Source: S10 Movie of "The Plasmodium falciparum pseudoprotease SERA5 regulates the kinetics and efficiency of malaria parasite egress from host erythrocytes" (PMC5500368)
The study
The authors delete the gene for SERA5, an abundant protein of the vacuole surrounding the parasite in its host red blood cell, and film how daughter parasites (merozoites) leave the host cell (egress).

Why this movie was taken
It belongs to a complementation test. Parasites of the SERA5-null clone 2F8_ΔSERA5 were given an episome encoding epitope-tagged SERA5 with its protease cleavage sites altered to block normal processing (line 2F8_ΔSERA5:SERA5mut). The episome also drives cytoplasmic mCherry (red), so red marks schizonts carrying it; levels vary, and non-red schizonts in the same field serve as comparison. Mature schizonts were held just before egress with the reversible PKG inhibitor compound 2, which was then washed out. Single panel, DIC (grey) overlaid with mCherry fluorescence, live at 37 °C. The methods give 5 s between images and 20–30 min of filming, with imaging for this experiment starting 4.5 min after washing. No clock or scale bar is visible in the two frames checked.

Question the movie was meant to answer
How do red and non-red schizonts compare in whether, when and how they rupture and release merozoites?

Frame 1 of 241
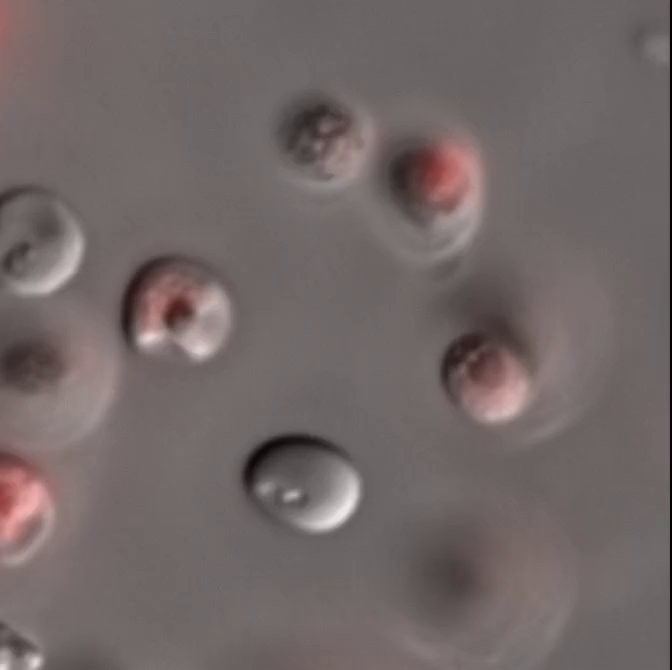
Each mature schizont is a nest of *Plasmodium falciparum* merozoites inside two envelopes, the parasitophorous vacuole membrane and the host red cell membrane. In other work, PKG activity triggers discharge of the protease SUB1 into the vacuole, where it cleaves SERA5 and other proteins. The vacuole membrane then breaks, the red cell membrane becomes leaky and bursts, and the merozoites scatter. Compound 2 stalled these parasites upstream of SUB1 release, so its washout should restart them roughly together. The experiment asks whether SERA5 that cannot be processed normally alters egress in SERA5-null parasites; mCherry reports the episome, not SERA5 itself.

The in-focus mCherry-positive schizonts still appear enclosed at this point, about 4.5 min after washout if the movie starts where the methods say. Their signal ranges from strong to weak, suggesting uneven episome copy number or expression. In one, the parasite mass surrounds a dark body, probably hemozoin left from haemoglobin digestion. A granular neighbour with little or no mCherry looks packed with merozoites and is a candidate comparison cell. The smooth oval cell in the close-up holds only small inclusions and no mCherry; it is probably not a mature schizont, so its failure to rupture would say little about SERA5. No freely dispersed merozoites are evident, but one still image cannot show whether any vacuole has already opened.

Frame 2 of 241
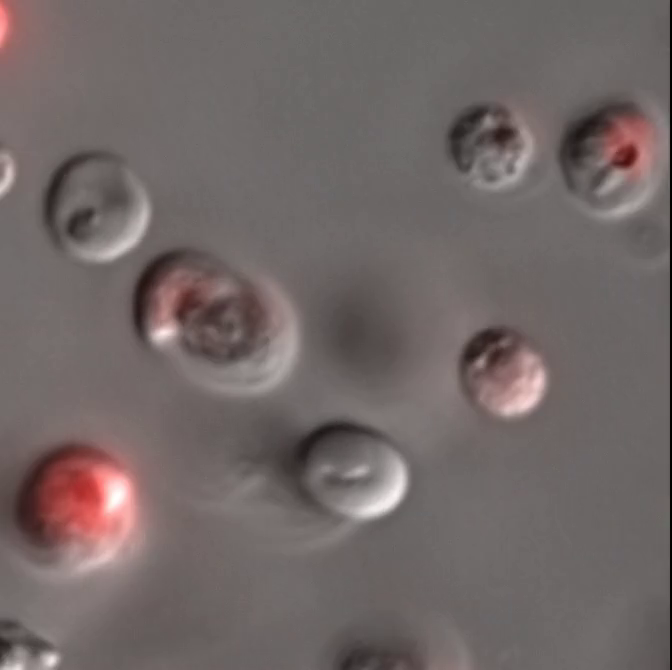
No schizont visibly ruptures in this interval, nominally 5 s. The cells are still being carried and settling after washout: they travel by very different amounts, as expected for loose cells at different heights. The weakly mCherry-positive schizont with the notch seems to double in size, but its own outline and bright notch persist; a second, granular cell has come to lie over or against it, probably the blurred neighbour from the previous frame. This is overlap, not swelling or merozoite release.

The strongly mCherry-positive schizont now lies almost wholly in view with a closed outline, so its stronger signal need not mean new expression. The granular cell with little or no mCherry is sharper, and its packed lumps support the earlier reading of a mature schizont. Beside it, an mCherry-positive parasite surrounds a compact dark body, probably hemozoin. Both remain enclosed, so the comparison between them is still open; PKG signalling may have restarted, but DIC and mCherry do not report it.

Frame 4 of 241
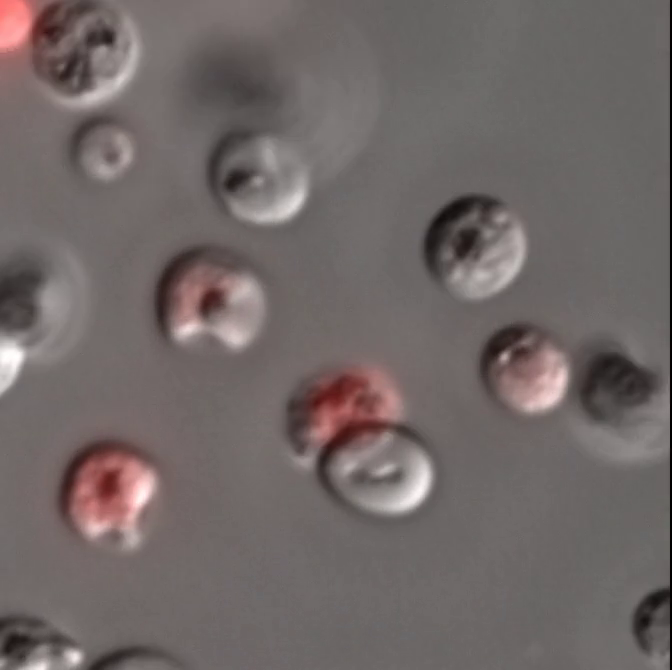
No schizont visibly ruptures or releases merozoites over this nominal 10 s; loose cells are still drifting and settling. The notched, weakly mCherry-positive schizont is alone again with its outline intact, confirming the earlier overlap. Its mCherry fills only one side around a dark, probably hemozoin, body, so the pale remainder may be host cytoplasm not yet consumed, and this parasite may be less mature than a packed schizont.

The strongly mCherry-positive schizont now shows an indented edge with a small unlabelled tag, so its earlier closed outline probably owed much to defocus. The tag changes little once the cell is sharp, so it is not evidence of egress. Retained mCherry does not prove an intact vacuole either, since the protein sits inside the parasites.

The candidate comparison pair has drifted away. Another lumpy mCherry-positive parasite has arrived and now overlaps the smooth oval cell, and granular cells with little or no mCherry offer new comparisons.

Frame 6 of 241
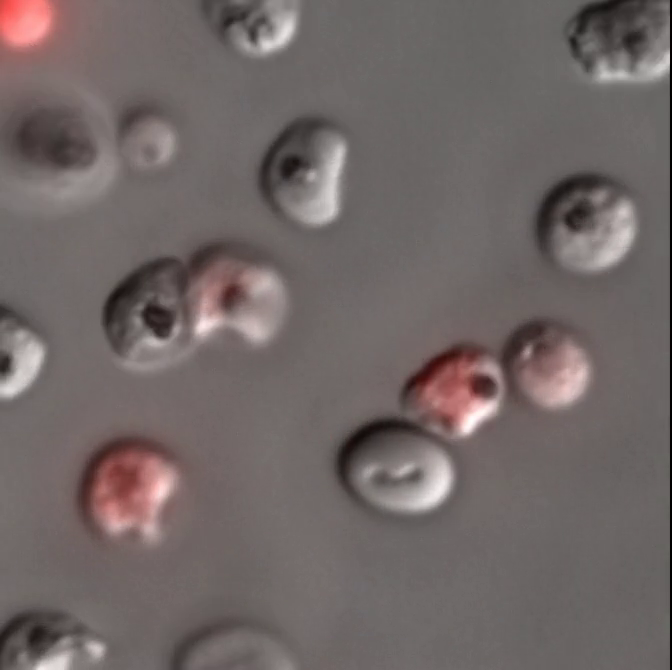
No schizont ruptures over this nominal 10 s, and no merozoites scatter from mCherry-positive or mCherry-negative cells. The cells are still rolling and drifting, and their changing shapes come from that. The lumpy mCherry-positive parasite slides off the smooth oval cell and turns, showing a compact dark body at its edge that excludes mCherry. This fits hemozoin in the digestive vacuole remnant, outside the cytoplasm that holds mCherry. Its unlabelled flank drops from view as it turns, so nothing need have been shed.

With the overlap gone, the oval cell's "inclusions" look more like a central crease or dimple, so it is probably an uninfected red cell. A cell without mCherry but with a dense pigment body now abuts the notched parasite, and a bumpy-edged one has drifted in, perhaps with merozoites pressing on its host membrane. Both are better comparisons. Since vacuole breakdown can precede rupture by minutes in other work, intact outlines do not exclude early steps.

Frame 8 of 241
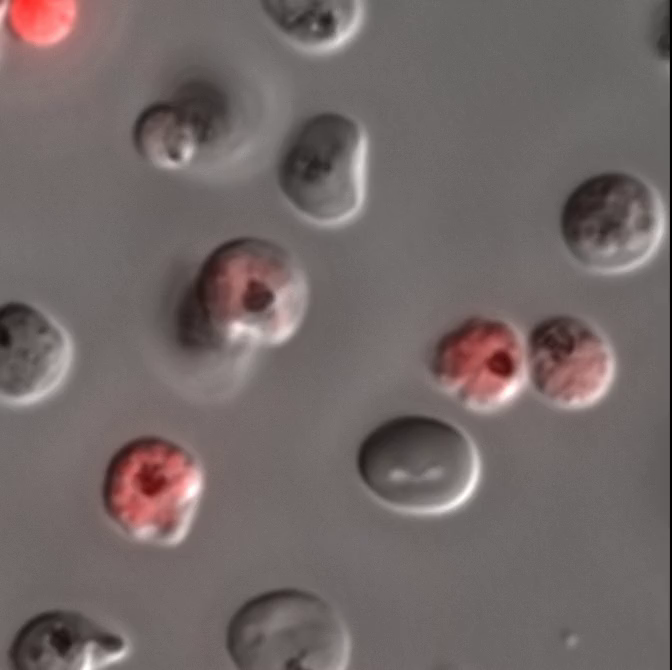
The schizonts stay enclosed over this nominal 10 s, whether mCherry-positive or not; as cells settle, the merozoite packing inside them becomes easier to see. The strongly mCherry-positive schizont shows lumpy mCherry around a dark central mass, fitting merozoites grouped around hemozoin, probably close to egress-ready. Its unlabelled "tag" now looks like a clear corner continuous with the cell's outline, perhaps host-cell space the parasites do not fill.

The notched parasite rounds out as it turns, and some mCherry appears beyond its dark body, weakening my suggestion that it is less mature. A granular cell without mCherry changes from one compact dark patch to mottling throughout. Vacuole breakdown could loosen its merozoites, but the uninfected cell's crease also changes, so focus and rotation are likelier.

The bumpy comparison cell leaves, and the pigmented one sinks behind the notched parasite. One tiny particle could be a free merozoite or debris, with no visible source.

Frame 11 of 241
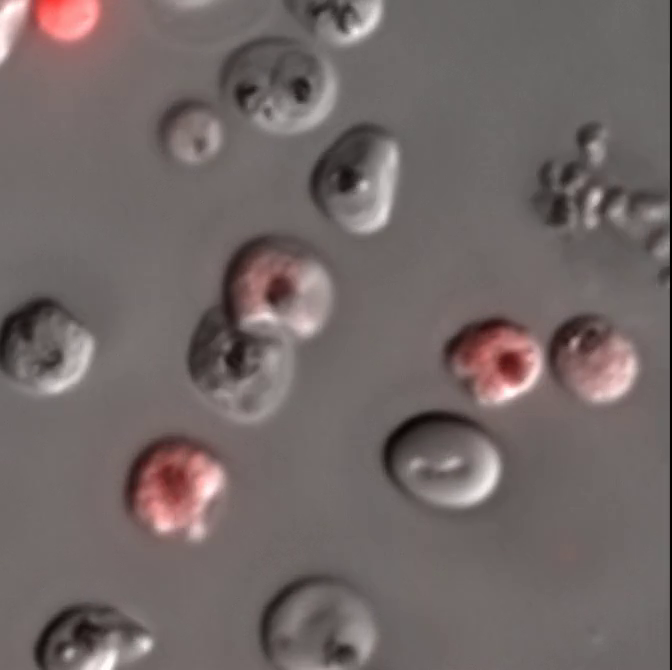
The first clear egress comes from a schizont without detectable mCherry: its host membrane opens and frees the merozoites. The granular cell is still round just before rupture, then within one nominal 5 s step its outline disappears and discrete merozoites lie in its place. Over the next step they spread from a compact clump into a loose string. In other work, the red cell membrane curls and everts as it bursts, helping to throw merozoites outward; drift could also have drawn these out. They remain partly clustered, but this is too soon to call dispersal defective.

This schizont's earlier mottling, which I attributed mainly to focus and rotation, may have been vacuole breakdown, though one sequence cannot settle it.

The in-focus mCherry-positive schizonts stay enclosed. The strong one's notch and tag return as focus shifts, so they are not egress. One early rupture does not establish a difference between the groups.

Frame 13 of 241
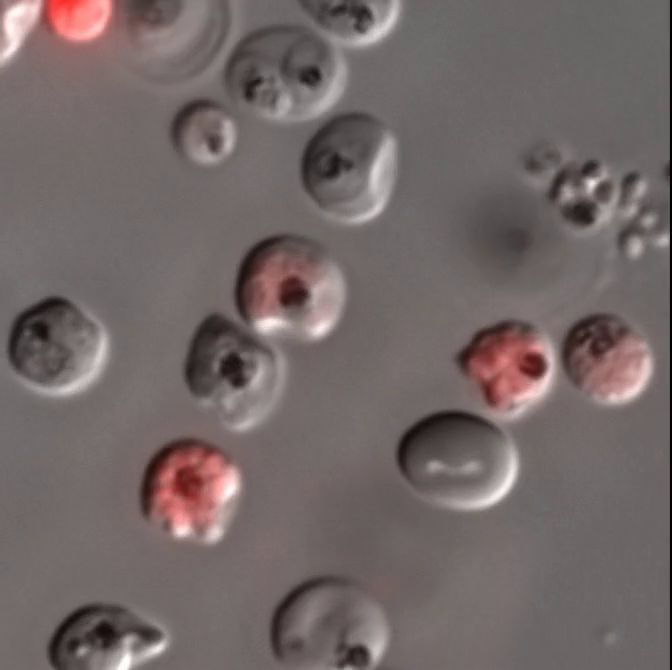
The merozoites freed from the mCherry-negative schizont keep separating, though incompletely. The loose string regroups, then resolves into one cluster around a dark body, a looser group and a few single cells, so shifting height and drift explain part of the change. The dark body is probably hemozoin in the residual body left when the merozoites budded off. Merozoites still around it could be physically held together, as in other SERA5-deficient parasites, or simply not yet moved apart; about 10 s cannot distinguish these.

No other schizont ruptures. The lumpy mCherry-positive parasite beside the uninfected cell changes from indented to round to angular as its dark body shifts, which fits rolling of an enclosed cell rather than merozoites pushing out. The strongly labelled notched schizont also holds together.

One mCherry-negative cell contains two separate pigment bodies, each within its own rounded compartment, suggesting infection by two parasites, so it is a poor one-to-one comparison.

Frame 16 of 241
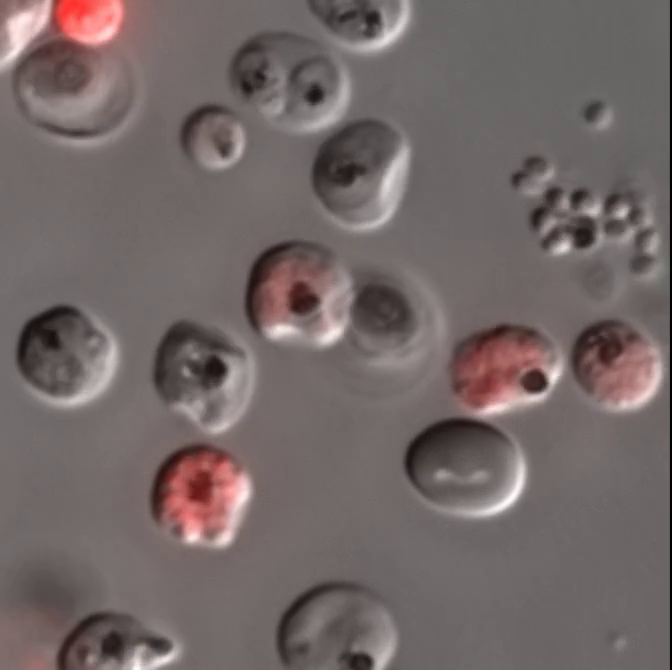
The merozoites released by the mCherry-negative schizont continue to come apart over this nominal 15 s. The tight cluster opens into a loose, flatter group of about a dozen distinct round merozoites around the pigment body, with a small group beside it and one cell well clear. This weakens the idea that those around the residual body were firmly held, although several still touch it or one another. Settling and drift probably help spread them, so this is not a clean measure of dispersal.

No mCherry-positive schizont ruptures. The strongly labelled one now shows lobes arranged like petals around its dark centre, good evidence that it is segmented into merozoites and a fair comparison cell. The lumpy parasite beside the uninfected cell changes from angular to elongated, its pigment body moving to one end; it keeps a closed outline, so turning remains likelier than egress. The weakly labelled parasite's altered edge comes from a defocused cell drifting against it.

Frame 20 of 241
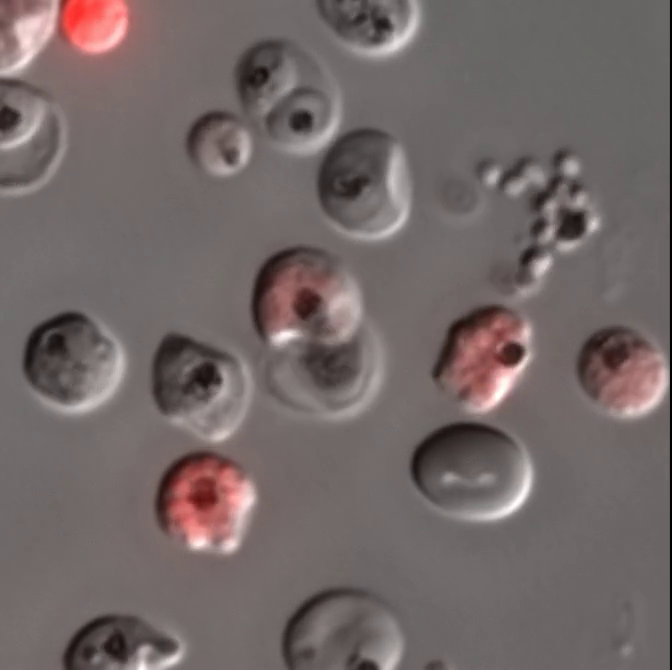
The merozoites freed from the mCherry-negative schizont stay linked rather than scattering over this nominal 20 s. The loose group draws back into a knot around the pigment body, with short chains reaching outward, while the one well-separated merozoite blurs and leaves view. That they rearrange and drift together makes some attachment, to the residual body or leftover membrane, more plausible than my last note allowed, although DIC shows no tether and settling could also bring them together.

No mCherry-positive schizont ruptures. The lumpy one keeps turning, its pigment body swinging along the edge, and its angular surface suggests a host membrane drawn closely over the parasites, with nothing escaping. The petal-like schizont is unchanged.

The doubly infected cell rotates and shows two smooth-edged parasites, each with its own pigment and host cytoplasm around them. They are probably less mature than segmented schizonts, so the lack of rupture there says little about SERA5.

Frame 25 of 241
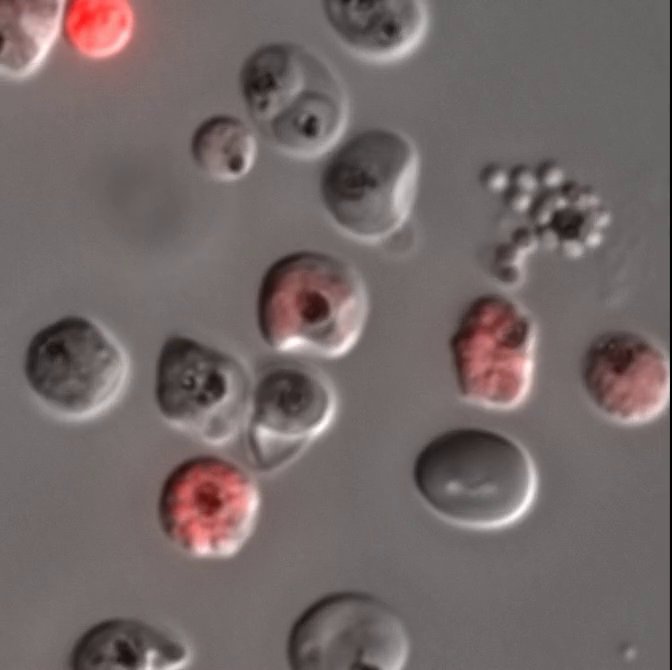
The merozoites freed from the mCherry-negative schizont behave as a linked group, which strengthens the case for residual attachment. Their knot opens into a rosette around the pigment body, while a row of merozoites swings out, straightens and bends back over a nominal 25 s without its members parting. Sticky merozoite surfaces, membrane remnants or the residual body could hold them together; DIC cannot tell which, and one rupture does not show that loss of SERA5 is the cause.

A merozoite-sized particle comes into focus, drifts to a pigmented infected cell and stays at its edge. It may be the single merozoite I said had left view, but nothing suggests invasion.

No mCherry-positive schizont ruptures: the lumpy one keeps turning and the petal-like one keeps its lobes. The mCherry-negative cell beneath the notched parasite emerges as one rounded parasite in a folded, partly unfilled host cell, probably too immature for comparison.

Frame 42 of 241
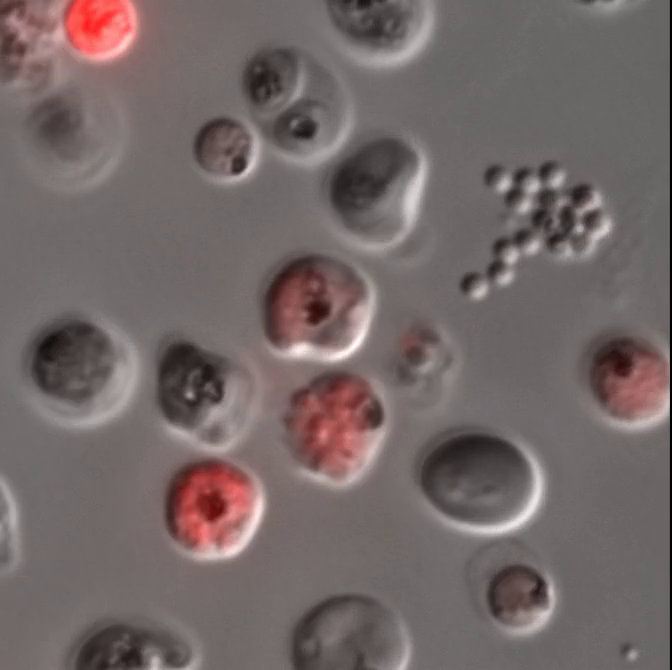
A second schizont ruptures, the one at the field edge beside the brightest mCherry cell. Its smooth, faceted outline holds for most of the interval, then gives way within a single nominal 5 s step, about 3.2 min into filming, to a heap of granular merozoites that stays clumped for the next 15 s. Its mCherry is weak and its bright neighbour adds glare, but it is redder than empty medium at the same distance from that neighbour, so I would tentatively count it as weakly episome-positive.

The lumpy mCherry-positive parasite stays together as it drifts, but goes from angular to rounder, with more distinct merozoite-sized lumps and its pigment bulging at the edge. Loosening after vacuole breakdown is possible; turning could also explain it.

The first cluster flattens and its chain straightens, then holds nearly the same layout. Settling onto the glass could now keep it in place, so this persistence adds little support for attachment between merozoites.

Weakly mCherry-positive fragments drift through from an unseen source. A small pigmented parasite arrives inside a pale, thin host outline, suggesting that its host had already lost haemoglobin without releasing it.

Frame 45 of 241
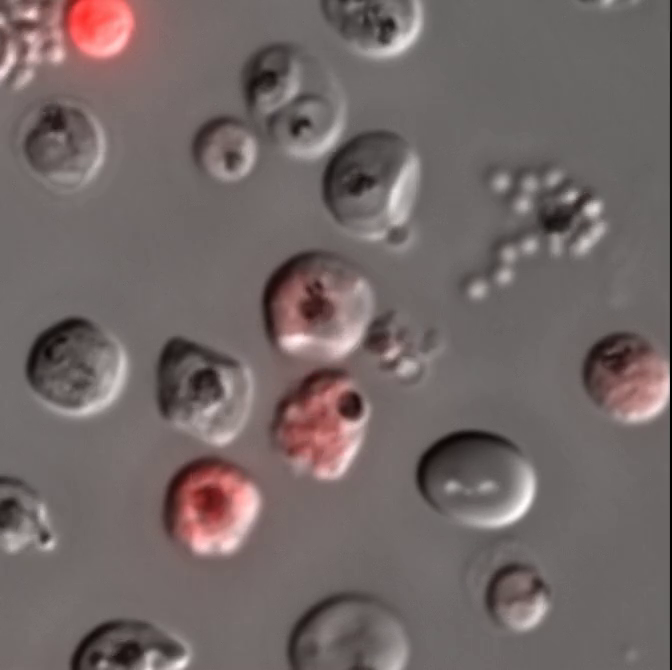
No further schizont ruptures over this nominal 15 s, but the second rupture's merozoites come apart: the granular heap resolves into separate round cells, some still touching. They carry weak mCherry of their own, about twice the redness of empty medium at the same distance from the bright neighbour, so glare alone does not explain it and the weakly episome-positive call stands, though how much SERA5mut such a parasite makes is unknown.

The drifting fragments also need correcting. They sharpen into a handful of merozoite-sized bodies, at most one or two weakly mCherry-positive, then rearrange and come to rest beside the notched parasite. They are probably a partial merozoite cluster from an egress out of view, though a degenerating parasite is possible.

The lumpy mCherry-positive parasite shows merozoite-sized bumps along its edge and a sharply rounded pigment body, fitting fully formed merozoites around a residual body under a close-fitting host membrane. A collapsed membrane after leakage is a guess; no merozoite leaves. The plane of focus shifts across the field, so the altered contrast of the first cluster is not biological.

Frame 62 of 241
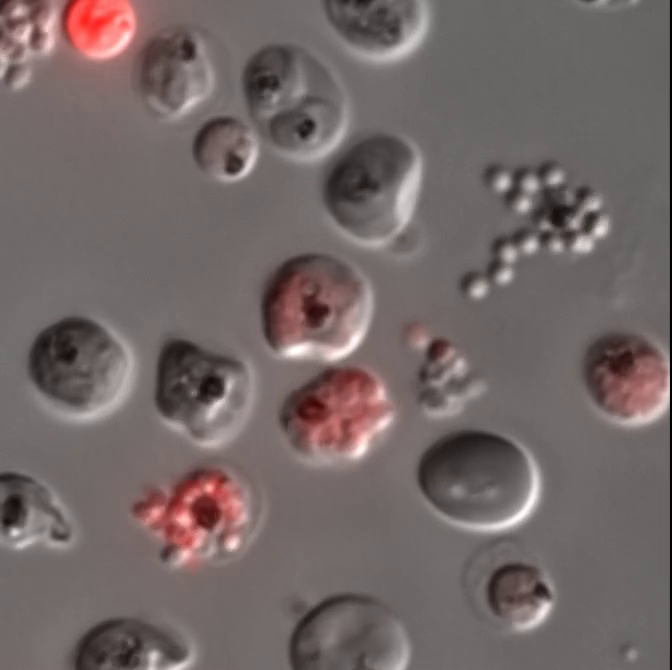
The first clearly mCherry-positive schizont to egress is the strongly labelled one with the petal-like lobes. Over roughly 35 s it loses its angular edge and notch and becomes rounder, with distinct merozoite-sized grains throughout, and it then keeps a closed, round outline for about 30 s. In other work the vacuole rounds up before it ruptures and the red cell membrane opens afterwards [PMC11731718], so this is probably the same sequence, though sharper focus helps the grains show. The host membrane then opens within a single nominal 5 s step, at the end of the interval: labelled merozoites spill out on one side, while a thin, pale envelope, probably the emptied red cell membrane, still curves around the other. Most stay heaped around the dark residual body, but rupture has only just begun, so this is not yet evidence of poor dispersal.

Rupture is therefore possible in a cell carrying the SERA5mut episome, here about four minutes after the first mCherry-negative rupture; single cells cannot establish a delay. The lumpy mCherry-positive parasite turns, its pigment swinging inward, and remains together. A small mCherry-positive body settles beside the partial cluster, perhaps a merozoite from an unseen labelled schizont.

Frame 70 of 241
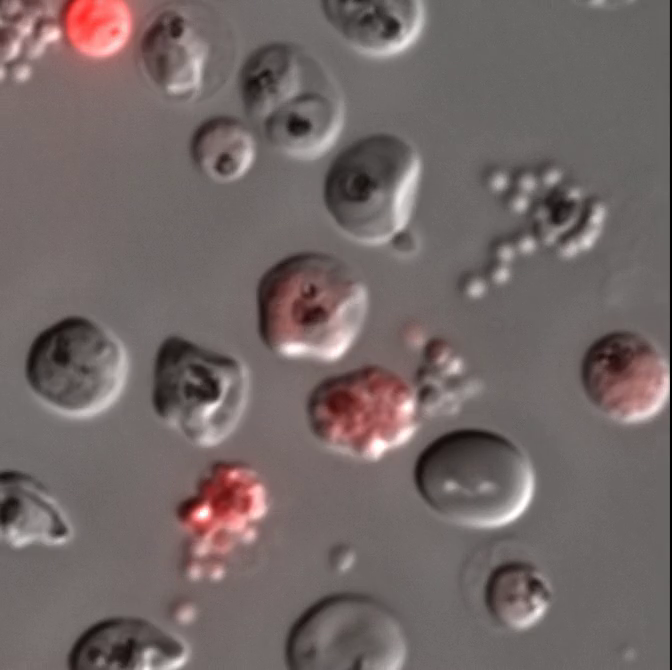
The SERA5mut episome-bearing schizont releases its merozoites, but they separate poorly. Within about 15 s of the previous frame, the labelled mass slides out of its pale envelope and one merozoite comes free; over the next 25 s that cell drifts away, a short tail of weakly labelled merozoites extends, and most stay knotted around the dark residual body. The brief outward movement fits release of tension as the red cell membrane opened. What holds the rest is unclear: the residual body, leftover membrane or sticky surfaces. The mCherry-negative cluster stayed grouped too, so this does not distinguish them.

The lumpy mCherry-positive parasite shifts abruptly against the partial cluster at the end while its neighbours barely move. A membrane giving way could do this, but no merozoite has left.

Beside the brightest mCherry cell, an mCherry-negative parasite now lies off-centre in a thin, rounded host outline. Its host has probably become leaky and lost haemoglobin, without visible merozoite release.

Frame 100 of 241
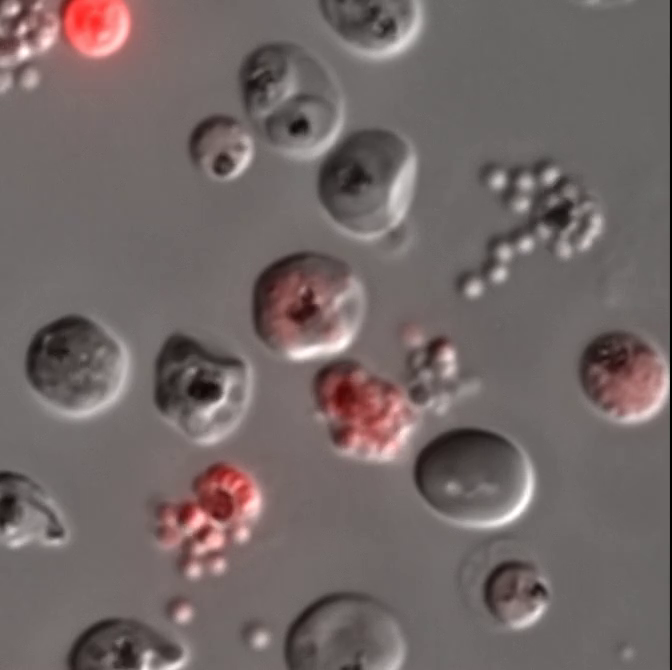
The merozoites from the ruptured episome-bearing schizont are probably held by their residual body. Over a nominal 2.5 min they never scatter: those around the dark centre settle into a ring of elongated cells pointing outward like spokes, as expected if their rear ends remain anchored where they budded. A side group swings out, folds back and spreads again without leaving, and the short tail stays put. The merozoite that came free barely moves now, so it has probably settled. Sticky surfaces or unseen membrane could still contribute.

The lumpy mCherry-positive parasite goes from oval to two-lobed, mostly within the first 30 s of the interval, and separate merozoite-sized knobs now make up its edge. This favours a host cell drawn tightly over the merozoites, as in the lobed stage that lasts several minutes before egress in other work [PMC3564835], over simple turning; DIC does not show whether the host membrane is still sealed.

No further schizont clearly ruptures. The round mCherry-negative cell keeps its granular texture, which varies only with focus, so nothing suggests that its vacuole has opened. The parasite in the leaky host drifts out of view, its fate unknown.

